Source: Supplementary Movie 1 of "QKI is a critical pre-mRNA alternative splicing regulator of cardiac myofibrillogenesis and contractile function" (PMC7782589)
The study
The authors differentiate human embryonic stem cells (hESCs) into cardiomyocytes in culture, using small molecules (CHIR-99021, then IWP-2). They compare control cells with lines in which QKI, a regulator of RNA splicing, was disrupted by CRISPR/Cas9, and ask what QKI does in cardiomyocyte differentiation and function.

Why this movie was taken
It is the unedited control in a set of movies of control and QKI-deficient sheets at Day 15 and Day 30 of differentiation. It shows a monolayer sheet of cardiomyocytes derived from control H1 hESCs at Day 15. The image is a single greyscale field that looks like transmitted light, with no fluorescent marker apparent; the black bands above and below are only frame borders. Any activity is described as spontaneous. No clock or scale bar is visible in the frames supplied, and the frame interval, playback speed and magnification are not given.

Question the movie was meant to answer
What spontaneous movement, if any, does the control sheet show at Day 15, and how does it compare between different parts of the field and over time?

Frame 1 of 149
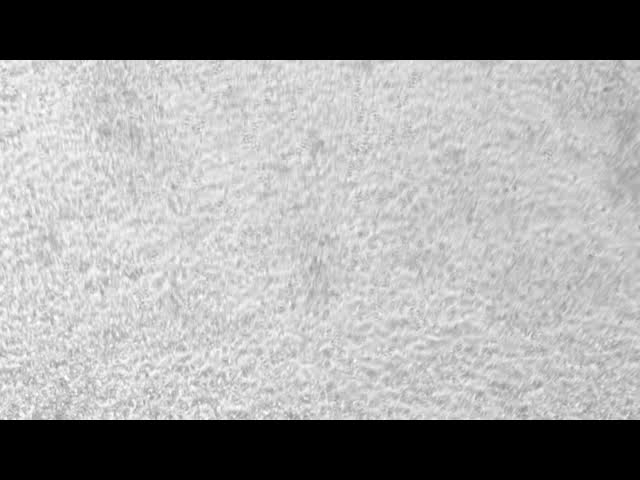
This is a continuous sheet of heart muscle cells made from control H1 human embryonic stem cells, with QKI intact, 15 days into differentiation. CHIR-99021 first activates Wnt signalling to push the stem cells toward mesoderm, then IWP-2 blocks Wnt so that they take a cardiac fate. In comparable cultures, immature cardiomyocytes depolarise on their own; calcium enters, triggers further release from the sarcoplasmic reticulum and binds troponin, so myosin pulls on actin within the sarcomeres. Gap junctions pass the depolarisation between cells and adherens junctions pass the force, so a well-coupled sheet can beat as one. QKI controls splicing, which in heart muscle includes transcripts for sarcomere, cytoskeletal and calcium-handling proteins (PMC10202634), so this sheet sets the baseline for the QKI-deficient lines.

The cells appear confluent: their refractile texture fills the field with no clear gap, which should allow coupling throughout. The sheet is not uniform, however. Some areas are finely granular, and a few darker patches are probably thicker or more crowded. Slanted streaks across much of the field could be the smear of a sheet already in motion as easily as elongated, aligned cells. Individual borders, nuclei and sarcomeres cannot be resolved. One still cannot show whether the sheet is resting, contracting or relaxing; that requires tracking the same texture over time, in several regions.

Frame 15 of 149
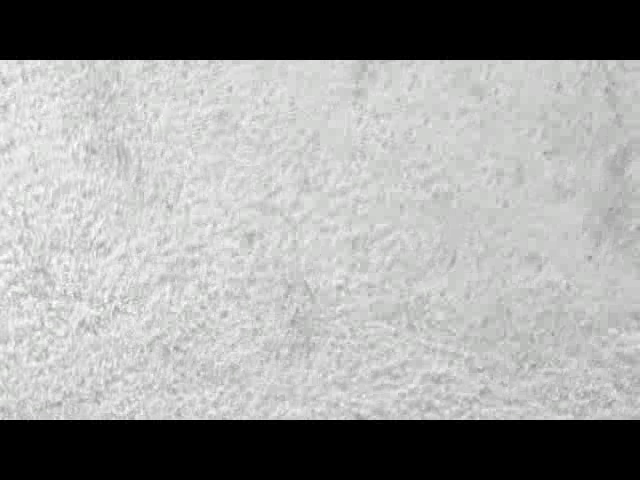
The sheet finishes relaxing, pauses, and then contracts as one connected tissue. At first all regions are still travelling toward the far edge of the field and slowing down, so the opening frame caught the end of a previous relaxation and its slanted streaks were smear, not aligned cells. Motion nearly ceases around frames 4–7, probably diastole. The texture then drifts toward the near edge, fast from about frame 10 and fastest at frames 12–15. Darker patches in the middle and on both sides all travel broadly this way, as expected if electrically and mechanically coupled cells shorten together and pull their neighbours along.

The flank on one side also swings inward, while the opposite flank barely moves sideways, and the near-edge tissue is already stopping by frame 15. A rigidly moving dish would carry every region equally, so these differences favour active shortening, with the main pull probably beyond the near edge. Repeated cycles would strengthen that. The texture is lost most on one flank because of motion blur and compression, which does not show a stronger local contraction or a gap.

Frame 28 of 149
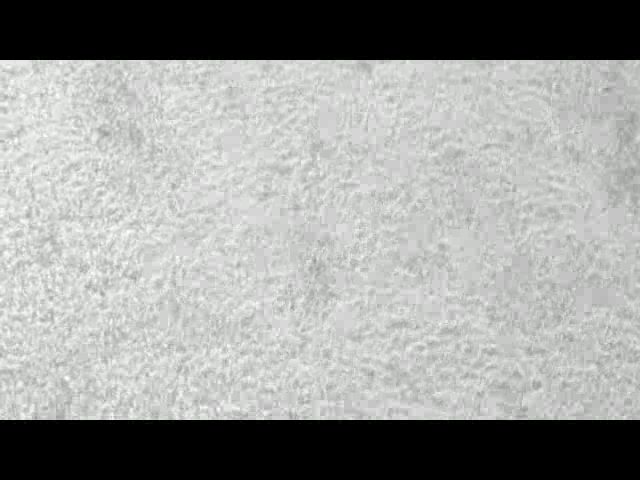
The sheet completes its stroke and then reverses, as expected if the cardiomyocytes reach peak shortening and begin to relax. The reversal crosses the field in order: tissue by the near edge has turned back by frame 16, the central patch follows around frames 16–18, and the patches beside the far edge keep moving inward until about frame 19. All then travel back toward the far edge, slowly at first and clearly faster by frame 28.

Far-side tissue travels further than near-edge tissue during the stroke, by about a third on one flank and two-thirds on the other, so the sheet is compressed along its direction of motion. That favours active contraction over a sliding dish. The order could reflect later activation, or softer tissue further from the main pull, which this movie cannot separate. The return is also slower than the rapid stroke before it. This fits relaxation in other cardiomyocytes, where SERCA and the sodium–calcium exchanger clear calcium, cross-bridges detach and stretched elastic elements recoil. Calcium is not visible here, so assigning the turning point to peak systole remains provisional. One reversal does not establish a rhythm; a second similar cycle would.

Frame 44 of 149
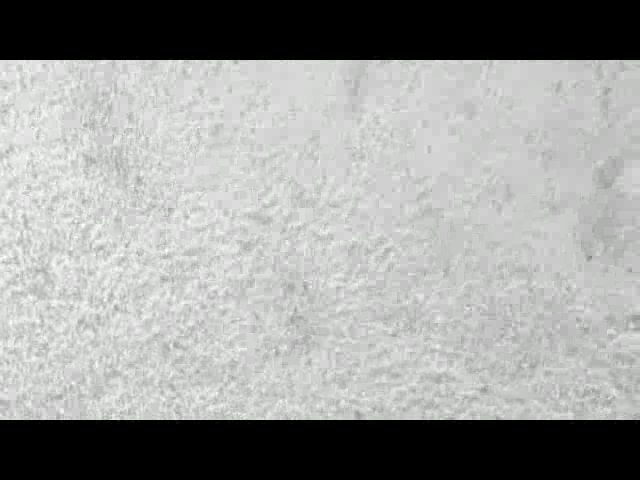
The sheet finishes relaxing, rests briefly and contracts again, giving the second cycle that the last note was waiting for. Near-edge tissue stops returning by about frames 30–32 and far-edge tissue by about frames 33–36, so the pause passes across the field; the centre is most nearly still at frames 33–35, consistent with diastole. The sheet drifts toward the near edge by frames 36–37 and moves fastest at frames 39–43. By frame 44 the near edge has already turned back and the centre is slowing, while the far side is still advancing and brings another darker patch in from beyond the far edge.

The slow start, fast stroke and direction repeat those seen before frame 15, roughly 28 frames earlier. This supports spontaneous beating, probably begun by pacemaker-like cells and spread through gap junctions, though two cycles do not establish a steady rate. One flank patch swings inward while the opposite one barely moves sideways, and far-side tissue closes on the centre. Such uneven strain further favours shortening over a sliding dish. The smoothed flank reflects motion and compression, not lost cells.

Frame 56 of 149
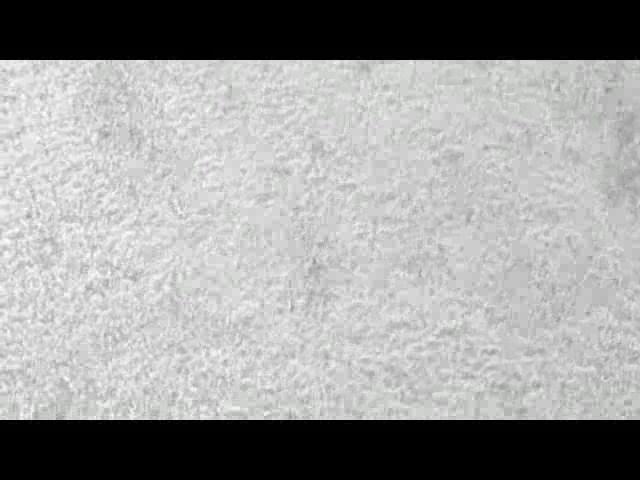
The sheet reaches the turning point of its second contraction and starts to relax, repeating the first cycle closely. The central patch turns around frames 44–46 and is edging back while the patch beside the far edge keeps moving inward until about frame 47; by frame 50 both are clearly retreating. The first far-edge turn came near frame 19, so the two lie about 28 frames apart, matching the spacing of their onsets. That strengthens the case for a regular spontaneous beat, although the interval in seconds is unknown.

At the turn, tissue along the direction of travel is about 11% shorter than at rest on one flank, 16% in the middle and 19% toward the other flank, and it then re-extends. The reversal runs from near edge to far edge as before, unlike a rigidly sliding dish. Unequal stiffness, uneven force or a conduction delay could each explain this. The return is gradual until frame 54, then faster in all patches by frame 56. This probably reflects calcium clearance and cross-bridge detachment giving way to elastic recoil, neither visible here.

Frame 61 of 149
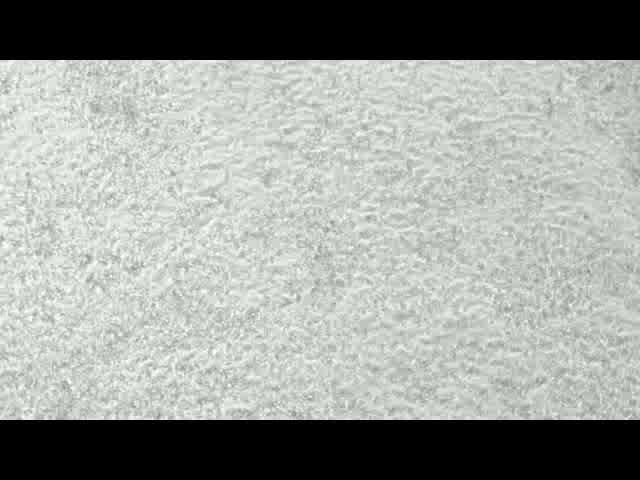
The sheet completes its second relaxation and settles into diastole. Cardiomyocytes across the field lengthen back quickly through frame 57, then slow, and the centre has essentially stopped by frame 61. Near-edge tissue reaches its resting point first, around frames 57–60, and far-edge tissue last, still creeping outward at frame 61. Far-side tissue also travels outward almost twice as far as the centre over this stretch, so the tissue between them re-extends, reversing the shortening seen during the stroke. The flank patch retreats until it has almost left the field.

Such graded recovery fits elastic recoil of a coupled sheet as cross-bridges detach, more than a dish sliding back. Unequal stiffness or attachment could make the recovery uneven. The return takes about 15 frames from the central turning point, as in the first beat, so the time course of relaxation is reproducible as well as the beat interval. The abrupt gain in sharpness at frame 61 affects the whole field within one frame, so it is an encoding refresh rather than a cell response; the loss of movement is what marks diastole.

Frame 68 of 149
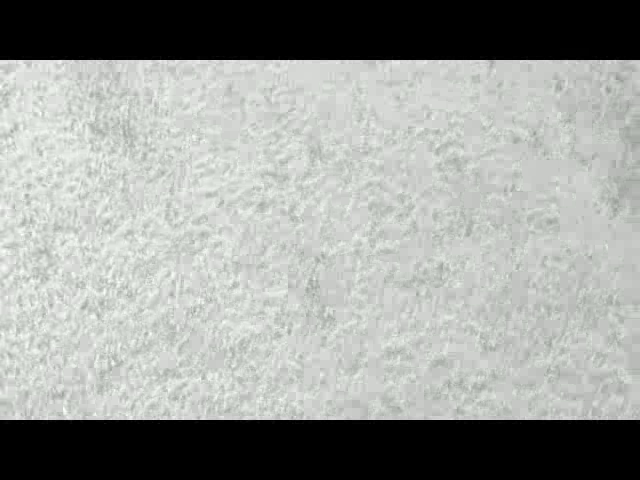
The sheet passes through diastole and starts a third contraction. The cardiomyocytes are nearly still through frame 63, apart from slow creep of the near-edge tissue and one flank patch edging inward. The whole sheet then drifts toward the near edge by frames 65–66 and accelerates sharply over frames 67 and 68, with the flank patch swinging further inward. This repeats the slow start and fast stroke of the last beat about 28 frames later, which supports a regular spontaneous rhythm.

By frame 68 all regions are moving at similar speed, but near-edge tissue has gone slightly further than far-side tissue, so the sheet between them is stretched by only about 1–3%. The far side is therefore being drawn along almost at once rather than trailing well behind. The slow phase is probably neighbouring cells, perhaps outside the field, taking up slack before local shortening. The flat areas on the flank are compression, not gaps.

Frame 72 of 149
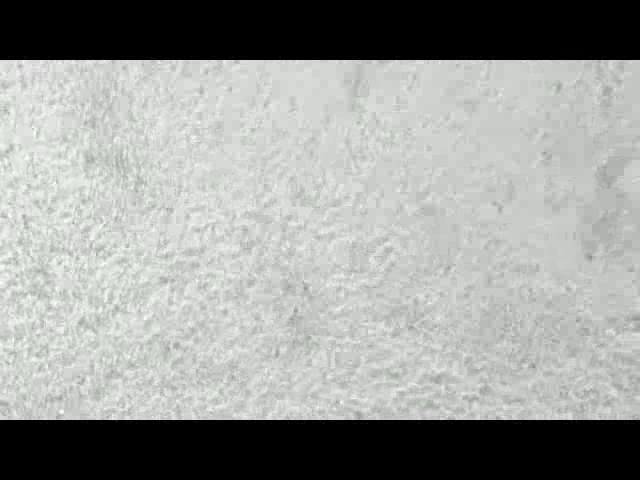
The sheet carries its third contraction to its peak, and different regions are now in different phases. The stroke is still fast at frames 70 and 71 (frames 68 and 69 are a repeated frame, so it did not stop). By frame 72 tissue beside the near edge has already turned back, the centre is slowing toward its stop, and the far-edge patch keeps travelling steadily toward the near edge. The patch on one flank moves the same way and swings inward.

The turn therefore begins at the near edge and reaches the centre before the far side, as in the two earlier beats. Far-side tissue is being packed toward tissue that has stopped, which is what shortens the sheet along its direction of motion. This supports a reproducible strain pattern set by the tissue's stiffness, attachments or order of activation, more than a moving dish. In comparable cells, calcium remains bound to troponin and cross-bridges keep cycling in this phase, which this movie cannot show. The far side has not yet reversed; the earlier spacing predicts its turning point a few frames from now.

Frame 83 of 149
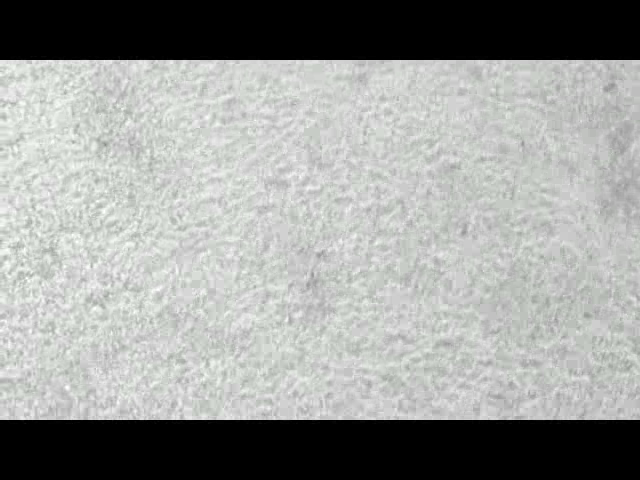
The sheet completes the turn of its third contraction and the cardiomyocytes then relax. The centre stops around frames 72–73 and starts to ease back, while the far-edge patch keeps closing on it until about frames 75–76, so the tissue along this axis ends up about 11% shorter than at rest on one flank and 16% in the middle. It re-extends as the patch travels back. This far-edge turn comes about 28 frames after the last and supports a regular spontaneous beat.

Recovery is uneven. The near edge reverses first and the far edge last, the same order as before, but once the far-edge patch and its neighbouring flank turn they return faster, clearly retreating by frames 77–79. The centre follows gradually, and the opposite flank recoils briefly and then only creeps until about frame 81. All move clearly outward by frame 83, with no pause yet. The repeated order points to a built-in mechanical pattern rather than a random sequence. Stretched elastic elements probably drive the late, faster recoil as cross-bridges detach. Cell texture returns across the previously flat flank, confirming that the sheet there is intact.

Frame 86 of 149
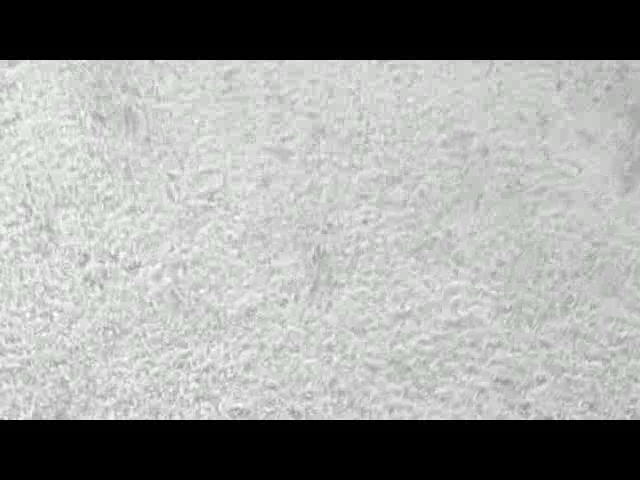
The sheet nears the end of relaxation after its third contraction, as the cardiomyocytes lengthen back toward their resting arrangement. The whole field is still moving toward the far edge at frame 85, but the centre has slowed by about half at frame 86 and tissue by the near edge has almost stopped, while the far side is still travelling quickly. The darker flank patch withdraws outward and toward the far edge until only its margin remains in the field, repeating its retreat after the second beat. That recovery of a similar position is what an elastic, coupled sheet should do once cross-bridges detach and calcium has fallen, though calcium and tension are unseen here.

The near edge thus settles before the centre, and the centre before the far side, the same sequence as the reversal. The earlier returns took about 15 frames from the central turning point, which places diastole a few frames from now; no pause across the field is visible yet. The smoothed texture on the flank is compression during fast motion, not a change in cell structure.

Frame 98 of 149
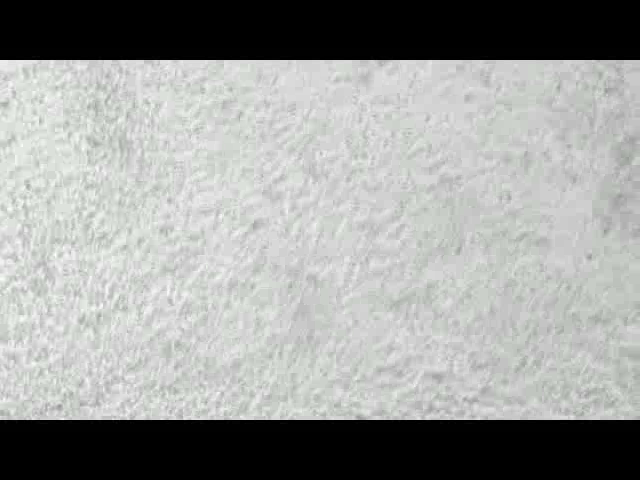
The sheet finishes relaxing, rests and begins a fourth contraction. The central cardiomyocytes keep returning until about frame 88 and are nearly still at frames 89–91, which supplies the diastolic pause missing from the last note. The far edge settles last, by about frames 90–91. The sheet starts to drift toward the near edge by frames 92–94 and shifts rapidly by frames 96–98. This slow-then-fast onset comes about 28 frames after the third, keeping the spontaneous beat regular.

Tissue by the near edge begins to creep first, and the flank patch then edges inward by frames 91–92, faster than the centre moves, as it did before the third beat. Activation may therefore start toward the near edge or that flank, although tissue there could also be pulled first from outside. By frame 98 near-edge tissue and the centre have travelled only slightly further than the far side, so the sheet between them is stretched by a few per cent at most before it shortens. The blurred flank texture reflects compression during motion.

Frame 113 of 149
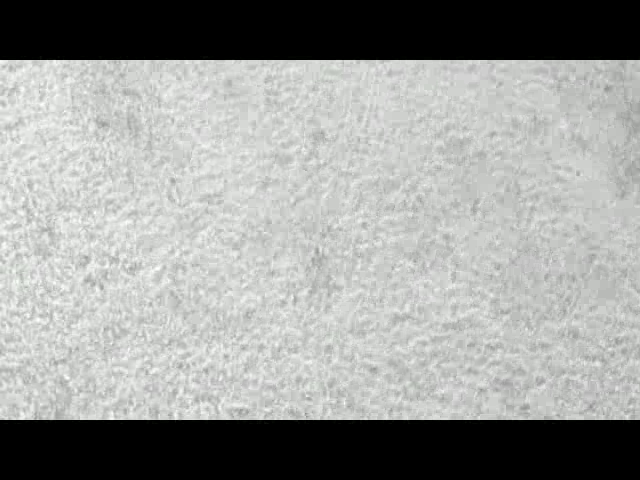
The sheet reaches the turning point of its fourth contraction and is relaxing by frame 113. Near-edge tissue turns first, by about frame 100, and the central cardiomyocytes have almost stopped by frame 101, but the far-edge patch keeps travelling toward them until about frame 103. At that point tissue along this axis is shorter than at rest by about 10% on one flank and 15–18% in the middle and toward the other. That is several times the small early stretch, so most of it is true shortening, not recovery from being pulled long. This turn comes some 28 frames after the third, again fitting a regular spontaneous beat.

Recovery is graded much as in the third beat. The far-edge and adjacent flank patches clearly retreat by about frames 104–107, the centre eases back less, and the opposite flank only creeps until about frame 108 before everything moves outward faster by frames 111–113. Such repeated regional lags suggest built-in differences in stiffness, attachment or activation timing, and argue further against a sliding dish. The slow-then-fast return probably reflects residual cross-bridges resisting recoil until calcium falls. No diastolic pause is visible yet.

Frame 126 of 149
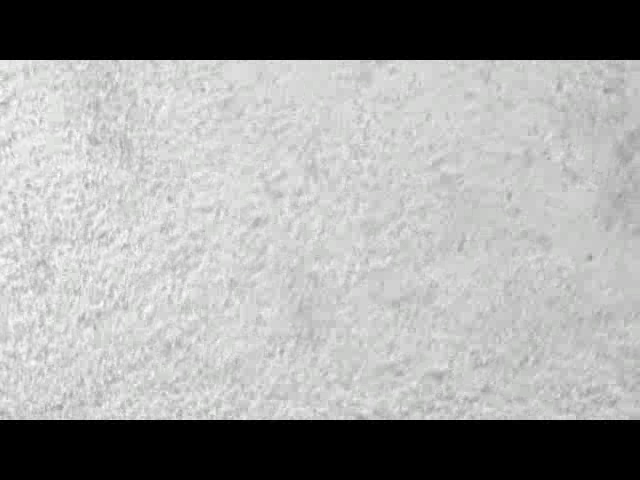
The sheet finishes relaxing, rests and starts a fifth contraction. The cardiomyocytes creep back toward the far edge until about frame 117 and hardly move through frame 119, the diastolic pause missing from the last note. By frame 122 the sheet is drifting toward the near edge, then shifts rapidly by frames 124–126 as one flank patch swings back into view. This fast stroke comes about 28 frames after the fourth, so spontaneous beating has stayed fairly regular throughout, as expected if a stable pacemaker region drives a coupled sheet.

The order of onset repeats. Near-edge tissue starts to creep around frame 116, while the far side is still settling; the flank then moves inward at frames 118–120 two to three times faster than the centre, and the opposite flank hardly moves sideways. By frame 126 near-edge and central tissue have travelled slightly further than the far side, so the sheet between them is about 3% longer than at rest. That supports a small early stretch, probably before the far-side tissue is activated or while it contracts less strongly. The field-wide tone change by frame 122 is probably another encoding refresh.

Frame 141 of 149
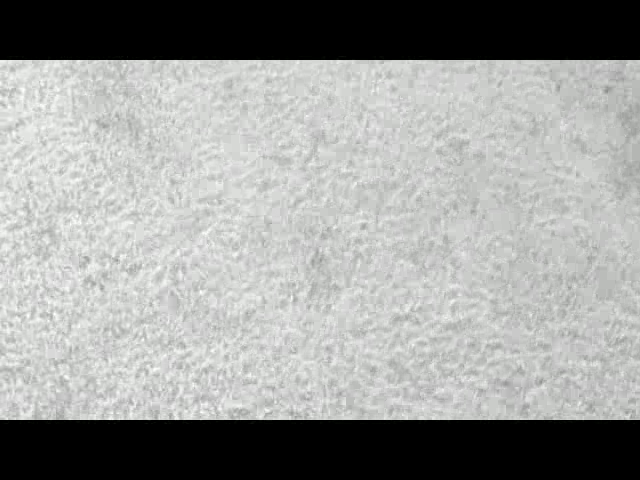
The sheet completes its fifth contraction and is well into relaxation by frame 141. Near-edge tissue turns at about frame 127 and the central patch by about frame 129, but the far-edge patch keeps closing on the centre until about frame 131, so the tissue along this axis is about 11% shorter than at rest on one flank and 16% in the middle before it lengthens again. This fifth turning point falls about 28 frames after the fourth, as expected if pacemaker-like cells are firing steadily, with little change in beat interval across the movie. The distance travelled by each region is also almost the same as in earlier beats.

Recovery follows a now familiar regional pattern. The far-edge patch and its neighbouring flank clearly retreat from frame 133, while the centre returns slowly and the opposite flank recoils a little and then creeps until about frame 136. All then recoil faster, near-edge tissue already slowing again by frame 141. The repetition makes fixed differences in stiffness, anchorage or activation timing likelier than chance variation, though motion alone cannot separate them. The late acceleration probably marks cross-bridge detachment releasing stored elastic strain. The sheet has not visibly reached its diastolic pause.

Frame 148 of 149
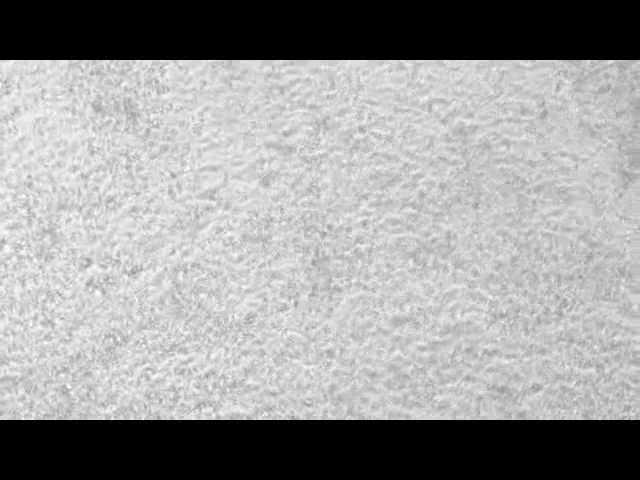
The sheet finishes relaxing, pauses in diastole and then begins a sixth contraction. Between frames 141 and 145 the flank patch withdraws to a thin margin and the far-edge patch also moves outward. Near-edge tissue settles first and the far side last, and the centre hardly moves at frames 145–146. By frames 147–148 the flank patch is edging back in, and the centre and opposite flank are also starting to drift slowly toward the near edge, though none has begun its fast stroke.

As before the earlier strokes, near-edge tissue creeps first and the flank then moves inward more quickly than the centre, fitting the roughly 28-frame beat interval. That repetition could mean activation reaching these parts first, perhaps from pacemaker-like cells beyond them, though compliant tissue pulled from outside would look similar. In other stem-cell-derived sheets the order of contraction does not always follow the order of electrical excitation (PMC7511828). The movie ends before the fast stroke, but five turning points show that control cardiomyocytes beat spontaneously and regularly at Day 15, as one coupled sheet with consistent regional differences in strain. The rate in seconds remains unknown.

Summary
Control H1 hESC-derived cardiomyocytes at Day 15 form a confluent sheet that beats spontaneously. In comparable cells, depolarisation raises calcium, which lets myosin pull on actin; gap junctions spread excitation and adherens junctions carry force. Only the resulting motion is visible here.

The first frames catch the end of a relaxation. After a quiet phase, each contraction begins with a slow drift and then a fast stroke, fastest near frames 12–15, 41–43, 68–71, 97–99 and 124–127. The centre turns near frames 17, 45, 73, 101 and 129, then relaxes, slowly at first and faster later, and is nearly still about 15 frames after each turn (near frames 33, 61, 89, 117 and 145). A sixth beat is starting at frames 147–148. Intervals of about 28 frames, and almost equal travel in each beat, suggest stable pacemaker-like activity. Uneven strain and recovery of position fit active shortening and elastic recoil in a coupled tissue better than a sliding dish.

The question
The movie answers this well for pattern. The whole field beats together and regularly, through five turning points, but not equally. Travel ranges from about a tenth of the field's depth at the near edge on one flank to about a quarter at the far edge on the other. At the turn, tissue along the direction of motion is about 11% shorter than at rest on one flank and 15–19% in the middle and toward the other. The turn starts at the near edge and reaches the far edge about four frames later, and settling and restarting run in the same order. This pattern changes little over time, and no region stays still throughout. Beat rate, velocity and absolute displacement remain unknown without a time or distance scale, and repeated frames limit timing to about a frame. In the companion movie of one QKI-deficient line at Day 15, motion is several times smaller per frame and less alike between regions, but unknown playback and magnification limit that comparison.

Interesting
First, near-edge tissue creeps first and one flank then moves inward faster than the centre, for example near frames 62–63, 91–92, 118–120 and 146–148. Activation may enter there, or tissue may be pulled from outside. In other sheets, contraction order did not always follow electrical order (PMC7511828). Confidence is moderate for the order and low for its cause; wide-field voltage or calcium imaging alongside motion tracking would separate these.

Second, the whole field shares one large stroke toward the near edge, with an early stretch of only 1–4% before it shortens. Other monolayers on rigid surfaces often show multiphasic contraction, whereas detached or softly supported ones show simple twitches (PMC9299844), so this sheet may be loosely attached and pulled toward a stronger region outside the field. Confidence is moderate for the strain and low for its cause; substrate imaging, stiffness measurements and sarcomere staining would test it.

Third, relaxation starts slowly and then accelerates, as in frames 50–56, 103–113 and 131–141. It does so within single regions, and near-edge tissue recoils briefly before its slow phase, so regional delays alone do not explain the curve. Slow calcium removal or lingering cross-bridges may resist recoil. Confidence is good for the pattern and low for the mechanism; simultaneous calcium and force recordings, with partial SERCA inhibition, would help.

